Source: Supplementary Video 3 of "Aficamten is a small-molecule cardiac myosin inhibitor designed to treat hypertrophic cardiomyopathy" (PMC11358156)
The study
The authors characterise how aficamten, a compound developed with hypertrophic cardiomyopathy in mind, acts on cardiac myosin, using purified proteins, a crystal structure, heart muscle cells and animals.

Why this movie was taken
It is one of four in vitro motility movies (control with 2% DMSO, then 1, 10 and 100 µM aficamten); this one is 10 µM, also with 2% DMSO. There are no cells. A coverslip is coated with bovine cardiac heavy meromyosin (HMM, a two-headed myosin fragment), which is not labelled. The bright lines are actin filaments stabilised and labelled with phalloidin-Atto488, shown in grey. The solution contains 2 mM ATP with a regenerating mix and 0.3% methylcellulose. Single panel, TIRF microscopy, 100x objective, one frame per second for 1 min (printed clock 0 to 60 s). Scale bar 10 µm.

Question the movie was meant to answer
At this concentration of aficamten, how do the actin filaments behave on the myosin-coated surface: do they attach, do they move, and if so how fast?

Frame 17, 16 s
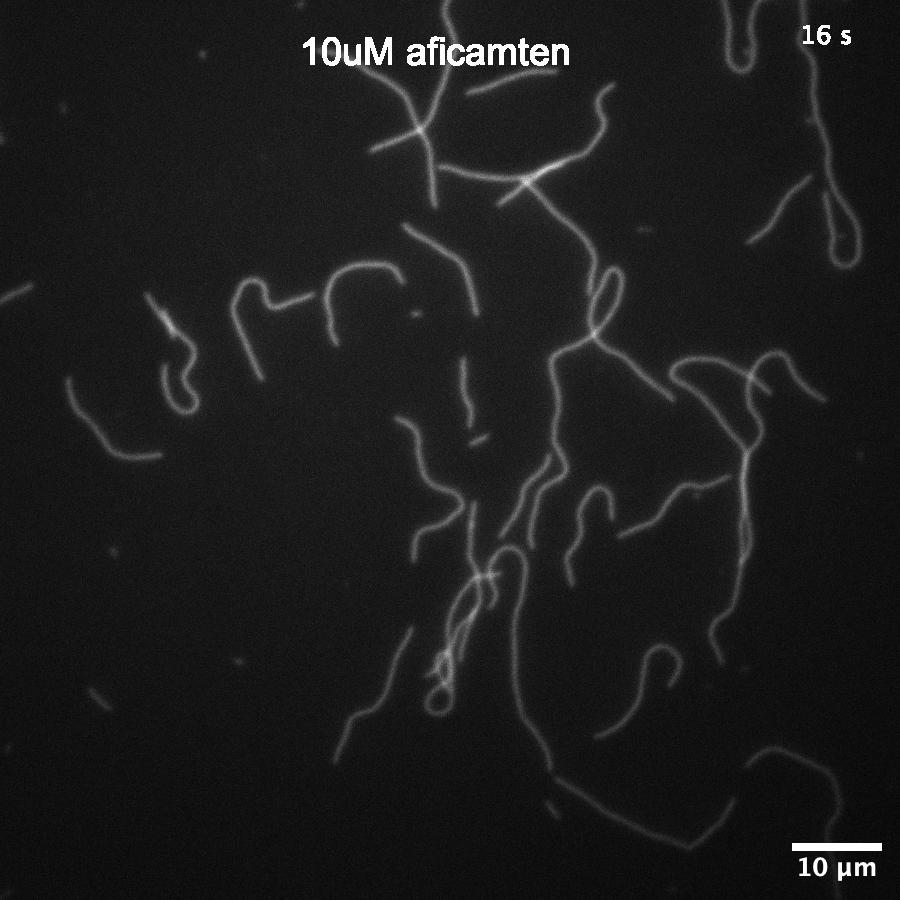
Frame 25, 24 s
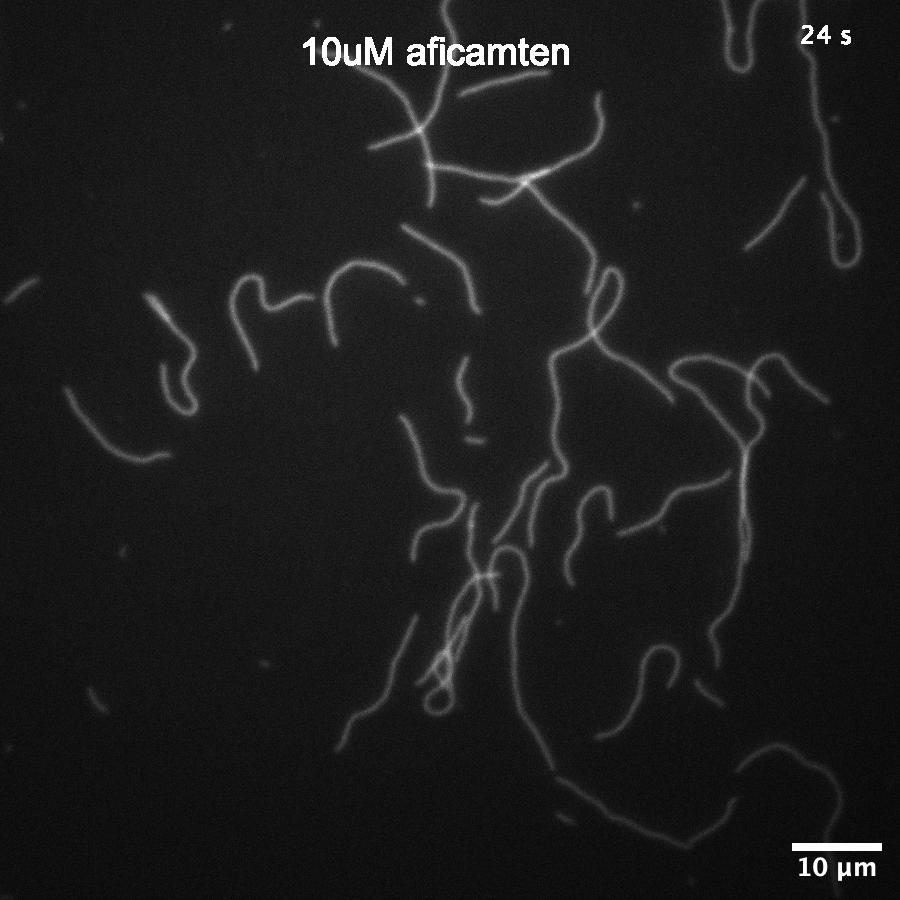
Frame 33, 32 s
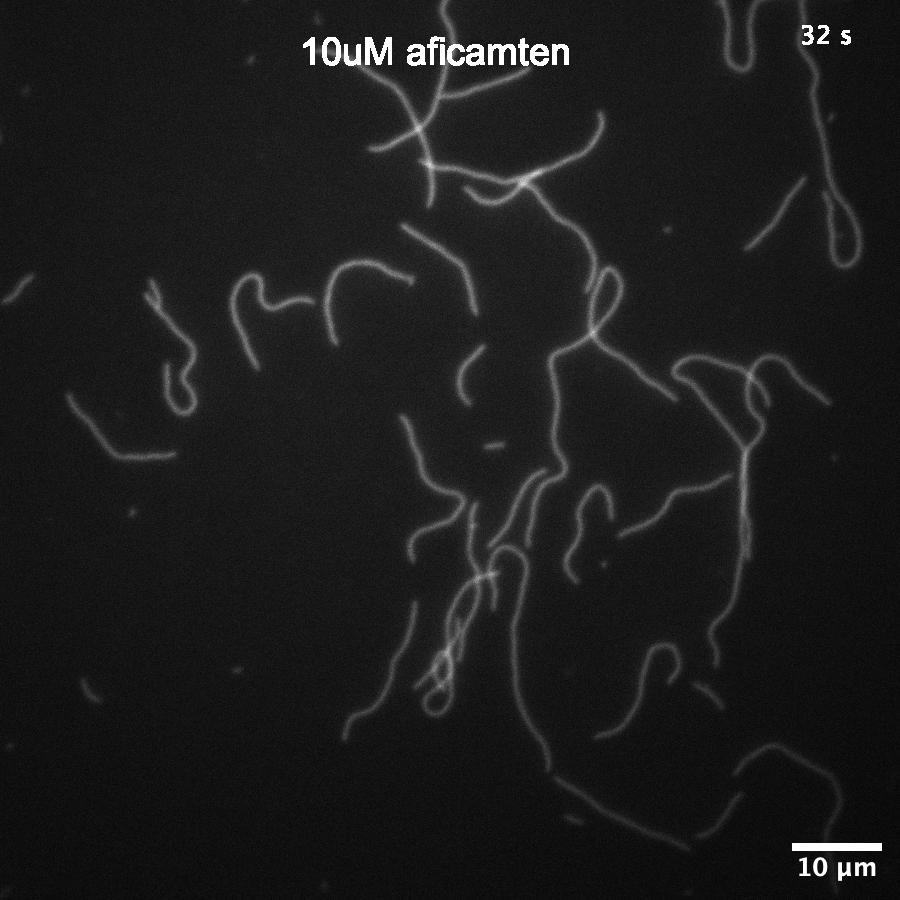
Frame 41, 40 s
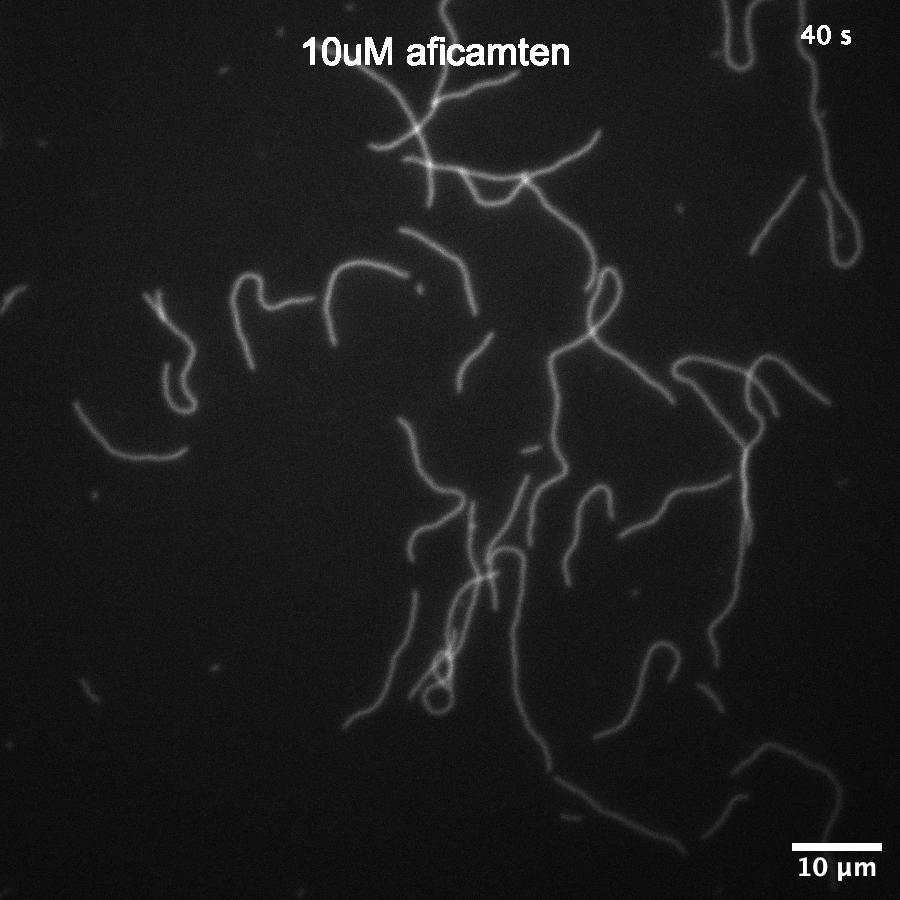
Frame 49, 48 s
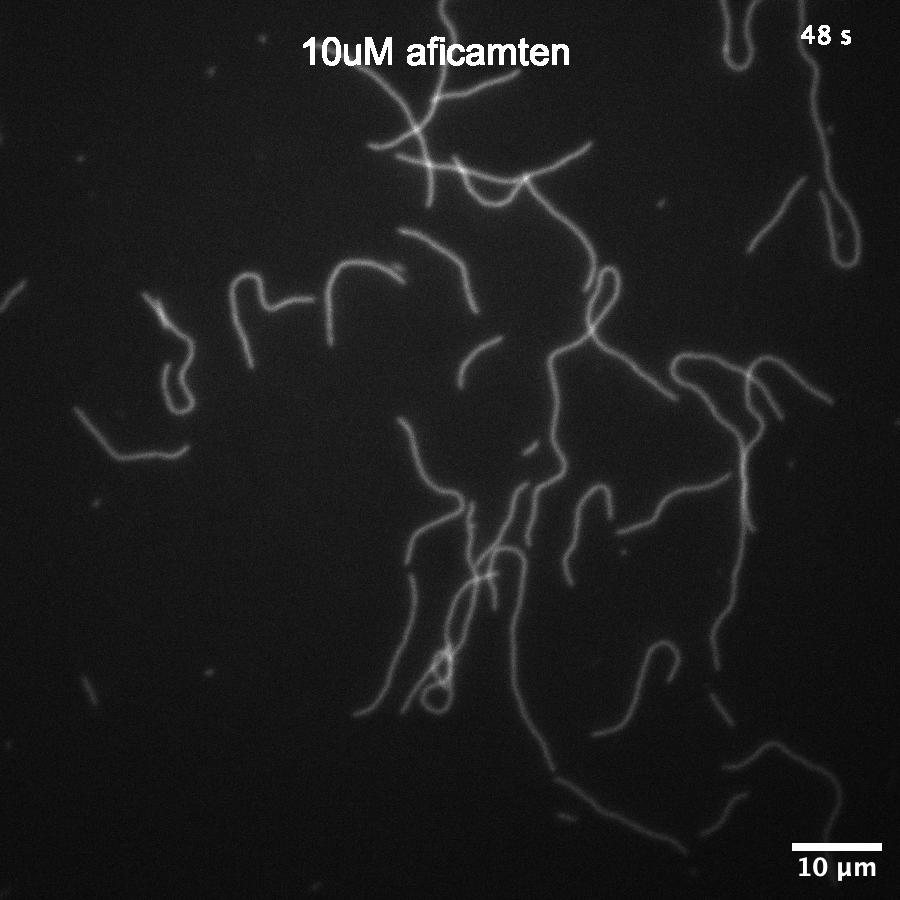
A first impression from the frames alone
Movers seem to pause when they meet another filament, then cross it. Frames: the front of the 14 µm filament reaches the vertical neighbour at about 20 s, stays within about 0.5 µm of the crossing until about 31 s, then goes on past it. The leading tip of the 20 µm partner reaches the 14 µm filament at about 39 s and is clearly across only by about 44 s. By the earlier notes, the 10 µm filament meets a neighbour by about 32 s, is still at 40–48 s, then resumes across it. The notes blame tethering heads or a chance shortage of active heads for such pauses, without tying them to contacts. Known: methylcellulose presses filaments toward the surface, so climbing over another filament should cost force. Inference: with few force-producing heads under aficamten, propulsion may be close to that cost. Crossings could then act as a crude force gauge that exposes lost ensemble force, not just lost speed. Three events could still be coincidence.

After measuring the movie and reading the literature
Two of three crossing pauses are real
Two of three drug-slowed actin filaments really stop for about 8 to 10 seconds while touching another filament and the third slides across at normal speed, but one minute of film has too few crossings to show whether the contacts cause the stops.

At 10 µM aficamten cardiac myosin pushes actin filaments at about 0.2 µm/s. The first reader proposed that moving filaments pause on meeting another filament, exposing weak collective force. Of the three events named, two are real stops and one is not. Whether contact causes them was tested and not established (P=0.23), and the comparison of dwell by dose could not be made with so few crossings.

A front tip cannot settle this, since it vanishes inside its neighbour's image. A real stop holds the rear too, so I followed rear ends.

The 14 µm filament's rear barely moves between 22 and 29 s, just after its front touches the vertical neighbour at about 20 s, then resumes, while its partner keeps sliding. The 10 µm filament's rear advances only about 0.3 µm between 39 and 48 s with its front at the neighbour, then runs on across; this stop begins seconds after contact. The 20 µm filament's rear moves at 0.22-0.26 µm/s throughout its crossing and slows only later, at 53-60 s.

Other evidence is divided. Against a contact effect, the 14 µm filament also stood still at 10-13 s before its crossing, a left-hand filament stalled from about 46 s with a gap still ahead, and slower movers with free fronts stalled for 8 s or more. For a contact effect, a short fragment stopped on nearing its neighbour, a filament touching a loop seemed to slow, and no fast free front stalled that long. Counting these, 3 of 6 contacts looked at have a stop beginning at or after contact.

At other doses, none of three checked crossings has a full stop; both at 1 µM show brief dips that other parts of the tracks nearly match. Four automatic 1 µM records of a stop remain unresolved. One pause measure rises with dose, another does not. At 100 µM little slides.

The paper reports mean gliding speeds in the text read and in Extended Data Fig. 8. Stop-and-go gliding is known when some heads hold strongly, and collisions in such assays turn filaments only slightly. My reading, inferred, is intermittent sliding plus tip concealment, about 55%. A drug-exposed crossing load stays at about 15% and needs many crossings per dose with whole-filament tracking.

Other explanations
1. Steric cost of crossing, exposed by low ensemble force under aficamten (the reader's idea), about 15%. For: events 1 and 3, the fragment, no long stalls in fast free fronts. Against: event 2 crosses at full speed at the same dose; event 3 stops seconds after contact; P=0.23. Not excluded.
2. Contact slowing that is general, not drug-dependent, about 20%. For: the same stops, plus dips at both 1 µM crossings. Against: comparable dips occur elsewhere on those tracks, and event 2.
3. Sparse tethering (dead or rigor-like) heads at fixed places, about 10%; cannot be separated from weak heads here.
4. Hidden tip only: accounts for event 2; excluded for events 1 and 3 by stopped rear ends.
5. Drift, repeated frames or bleaching: frame differences and mean brightness are constant, and neighbours keep moving during the stops.
6. Coupling of the 14 µm filament to its 20 µm partner: unlikely, the partner ran at about 0.2-0.3 µm/s during the stop.

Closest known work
Nearest opened: PMC5524339: filaments on skeletal HMM with a small share of a slow-release, strongly binding mutant myosin show distinct pauses and runs; same stop-and-go, different cause, not related to crossings in the passages read. PMC11358156 (source, opened): same assay, mean speed only. PMC5489493 (opened): actin-HMM collisions change direction only slightly and binary effects are weak; angles, no dwell times or drug in the passages read. PMC5805308 (opened for keywords): vertical force in gliding assays; nothing on crossings in the passages returned. PMC6494787 and PMC6155018: abstracts only, not opened. Nine searches found no use of filament crossings as a force gauge, over open titles and abstracts only. Left as new: two contact-time stops under aficamten, without a shown cause.

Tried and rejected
Automatic pairing of a lost front with a reappearing front gave few events, several implausible. Automatic front-to-rear matching mislabelled networks and merged tips before true contact; only visually checked events carry the argument, and four near-zero 1 µM records are left unresolved. The first path kymograph of the left arm took the wrong route and was redone. The thresholded front position in a check jumps to the crossed filament from 10 s and was not used as a speed. The short fragment and the loop contact were left out of the shift test; including them would probably move it towards a contact effect.

